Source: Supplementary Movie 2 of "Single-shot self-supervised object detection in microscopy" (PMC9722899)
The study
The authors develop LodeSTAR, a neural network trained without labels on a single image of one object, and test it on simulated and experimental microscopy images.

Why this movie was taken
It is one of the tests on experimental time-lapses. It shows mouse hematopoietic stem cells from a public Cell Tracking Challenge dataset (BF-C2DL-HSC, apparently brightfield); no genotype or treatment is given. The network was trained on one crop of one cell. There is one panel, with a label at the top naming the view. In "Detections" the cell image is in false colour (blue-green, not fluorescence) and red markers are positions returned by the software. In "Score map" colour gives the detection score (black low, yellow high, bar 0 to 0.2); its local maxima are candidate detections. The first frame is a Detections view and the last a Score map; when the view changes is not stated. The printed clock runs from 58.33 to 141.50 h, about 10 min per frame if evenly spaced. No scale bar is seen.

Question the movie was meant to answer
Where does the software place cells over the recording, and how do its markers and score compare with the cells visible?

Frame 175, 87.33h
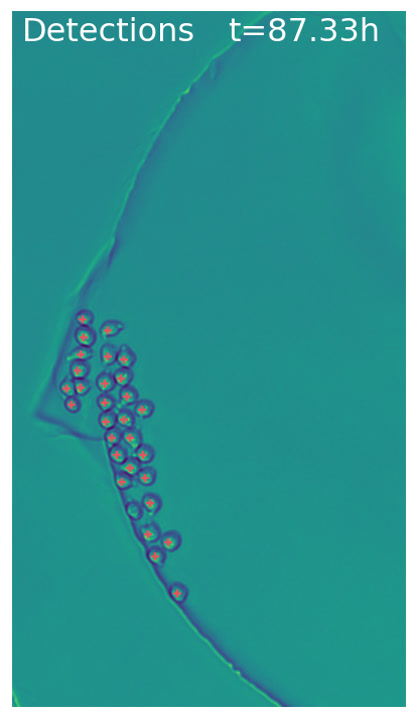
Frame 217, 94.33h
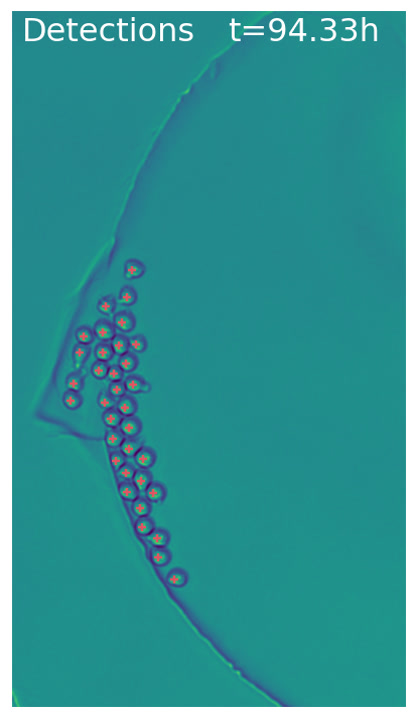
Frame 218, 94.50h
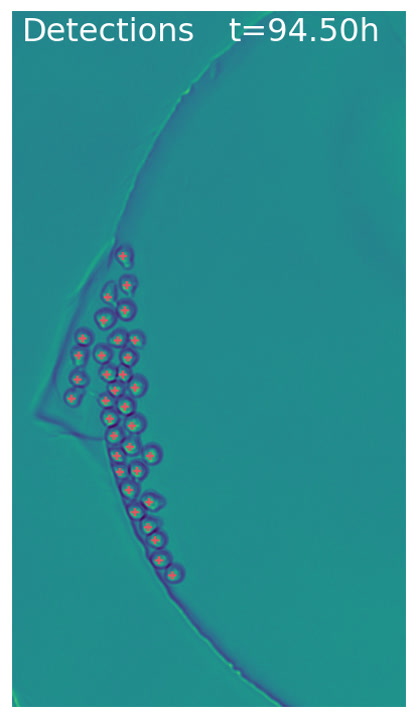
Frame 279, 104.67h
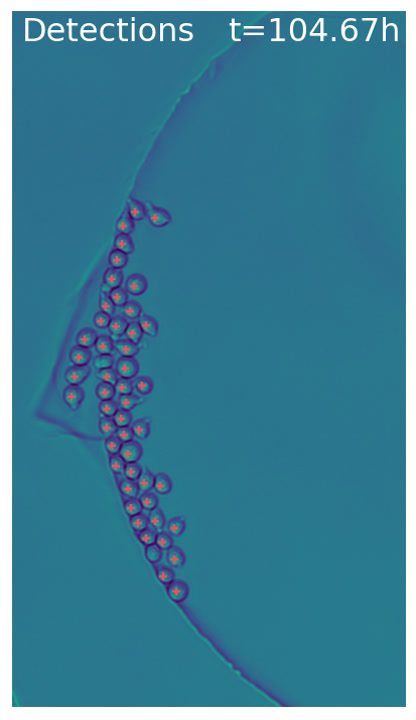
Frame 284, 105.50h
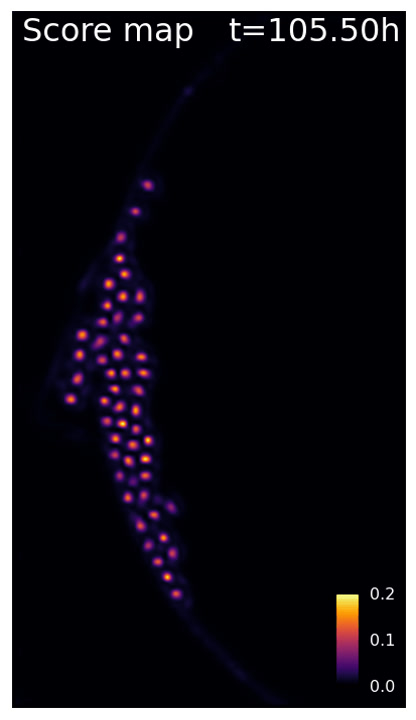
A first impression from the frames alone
The colony fills a segment with a nearly straight open edge, as if it rested on a tilted or dished floor. Frames: from about 122 h, and clearly at 133.83-141.50 h, the band is thickest beside the notch region and tapers toward both ends. Its open edge runs roughly straight across the concave wall instead of following the wall at constant thickness or bulging as a round colony. New cells lengthen the band at both ends and thicken it, and the open floor stays empty. Inference: pure contact guidance should give a layer of fairly even thickness, and mutual adhesion alone a rounded cluster. A chord-like edge centred on one part of the wall is what a shallow slope would give, with the edge as a contour line. Weakly adherent cells crawl but keep slipping back. If so, much of the apparent wall preference is gravity rather than a cell decision. The notes list a sloping floor only as one option and do not use this shape.

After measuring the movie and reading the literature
Stem-cell band grows an almost straight open edge
In one small well, a band of dividing mouse blood stem cells against a curved wall keeps a free edge that is straighter than the wall for most of the film, but this shape does not show that the floor slopes, because simulated cells that only cling to the wall and weakly to each other can make a similar edge.

No test that could settle the cause can be run here: floor height, plate tilt, neighbouring wells and adhesion are all unmeasured. What follows concerns one band of cells in one well.

The movie shows mouse haematopoietic stem cells growing from about 12 to about 133 against the concave wall of a hydrogel microwell. The first reader saw a segment with a nearly straight open edge and inferred a sloping floor.

The shape is partly confirmed. A chord fits the open edge better than a constant-thickness curve in 210 of 214 frames from frame 283, but in only 21 of 66 at frames 214-279. 'Nearly straight' is too strong: curvature is within a quarter of the wall's in just 101 of those 214 frames, and from frame 434 the edge is mildly hollow, 0.27-0.37 on a scale where the wall is 1. Cells touching the wall score about 1.1 on the same measure. The band tapers to both ends. It also retreats: an arm of cells far up the wall drew back about 80 px while the count rose from 49 to 56.

The argument for slope does not follow from shape. It assumes wall contact gives an even layer and adhesion a round clump; together they can give intermediate shapes. One simulated colony with wall attraction, weak cohesion and no slope had a near-straight edge at the observed lengths, but its curvature fell with growth where the real one rose, its band was thicker, and other settings did not match. Slope-only colonies came close too. Shape therefore does not discriminate. A drop-like constant contact angle beats a chord in 8 of 11 late blocks but a constant mild concavity in only 6 of 11, and fails earlier.

Direct signs of slope are weak. Edge cells step towards the wall, but at least as strongly in reversed time, so this is not slipping. Isolated cells show no overall drift in 97 steps, though the 69 at the lower end move towards the band, as slope or attraction would predict. Contrast does not change with distance from the wall; ring darkness changes slightly; the height sensitivity is unknown. A shallow tilt stays open.

Fig. 3f shows the shape without comment, and the text uses these cells for detection scores only. The nearest opened paper explains edge gathering of endothelial cells in gel wells by adhesion, tension and cohesion. What is new is only the edge measurement in this well. A z-stack, a tilted plate or the dataset's second sequence would be the next test.

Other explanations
1. Tilted floor, edge as contour line: about 0.2 alone, 0.2 more together with adhesion. For: edge near a chord at 174-213 and 294-433; mean edge normal between -4 and -20 degrees in most frames after 74; the open floor stays empty; the upper arm withdrew. Slope-only simulations overlap the data at some settings (g 0.4, noise 0.8: -0.30, -0.36, 0.02), so simulation does not exclude it. Against: about 10 h of closer to wall-parallel edge (chord better in 21 of 66 frames) and late hollowing of 0.3, which a fixed straight contour alone does not predict. Neutral: edge cells with few neighbours step towards the wall (-1.63 px per frame), but -2.32 in reversed time, so this is confinement or selection of outermost cells. One asymmetry is left: lower-end cells move up the band by -0.67 px per frame (CI -1.16 to -0.20) and +0.45 (-0.04 to 0.97) reversed, i.e. ordinary net motion, not a restoring force. Well-isolated cells (97 steps) show no drift: dx -0.47 +/- 0.49, dy -0.91 +/- 0.60; the 69 lower ones do, dy -1.67 +/- 0.65, upward towards the band, which fits slope or attraction to neighbours. Focus: overall contrast has no trend with depth (0.1 of 35 over 60 px); ring darkness changes by 1.8 of 63. A synthetic blur of 0.5 px changes contrast by 2.3, so blur is detectable, but how much height that means is unknown. Shallow slope remains open.
2. Dish with its low point by the band: about 0.05; its contours would bulge to the open floor.
3. Pure wall-following at constant thickness: about 0.03; worse than a chord in 210 of 214 frames from 283.
4. Strong mutual adhesion alone: about 0.02; gives a round clump.
5. Detection or view artefact: about 0.02; markers sit on visible cells.
The remainder is unassigned (for example chemoattraction or medium flow, not testable here).

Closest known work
Nearest opened: PMC9189654 (keyword passages): endothelial cells in soft hydrogel microwells move to the edge, modelled by tension, adhesion and cohesion; the authors argue against contact guidance and curvature. Same: edge gathering in a gel well without invoking slope. Different: adherent cells, rings, no growing segment, no open-edge shape. PMC10333123 (keyword passages): the same dataset, bright-field mouse haematopoietic stem cells in hydrogel microwells; nothing on band shape or floor in the passages found. PMC5548907 (keyword passages): mouse HSCs dividing in 100 um microwells, division counts only in the passages found. Not opened, leads only: PMC7518267, PMC12871585 (settling and conical wells). Left as new: only the measured edge curvature over time in this one well. All ten searches were used; no report of it was found.

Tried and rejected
Length against cell number as a chord test: exponent 0.49, late 0.47, between 1/3 for a chord and 1 for a constant layer; absolute fits ran to the bound of the cell-area scan (280; measured 333-360), so not used. Direction of few-neighbour steps: looked like slip, failed the time-reversal check. Packing: spacing 18.1 px at 15-30 px from the wall, 18.6 at 60-75, fits gravity, crowding or wall attraction alike. Curvature against band length: Spearman 0.67, p 0.02 in 11 late blocks that are autocorrelated and also ordered in time; 0.31, p 0.16 over all 22. Simulations of slope and no slope overlap. Synthetic blur control: sensitive to 0.5 px blur but not calibrated to height.

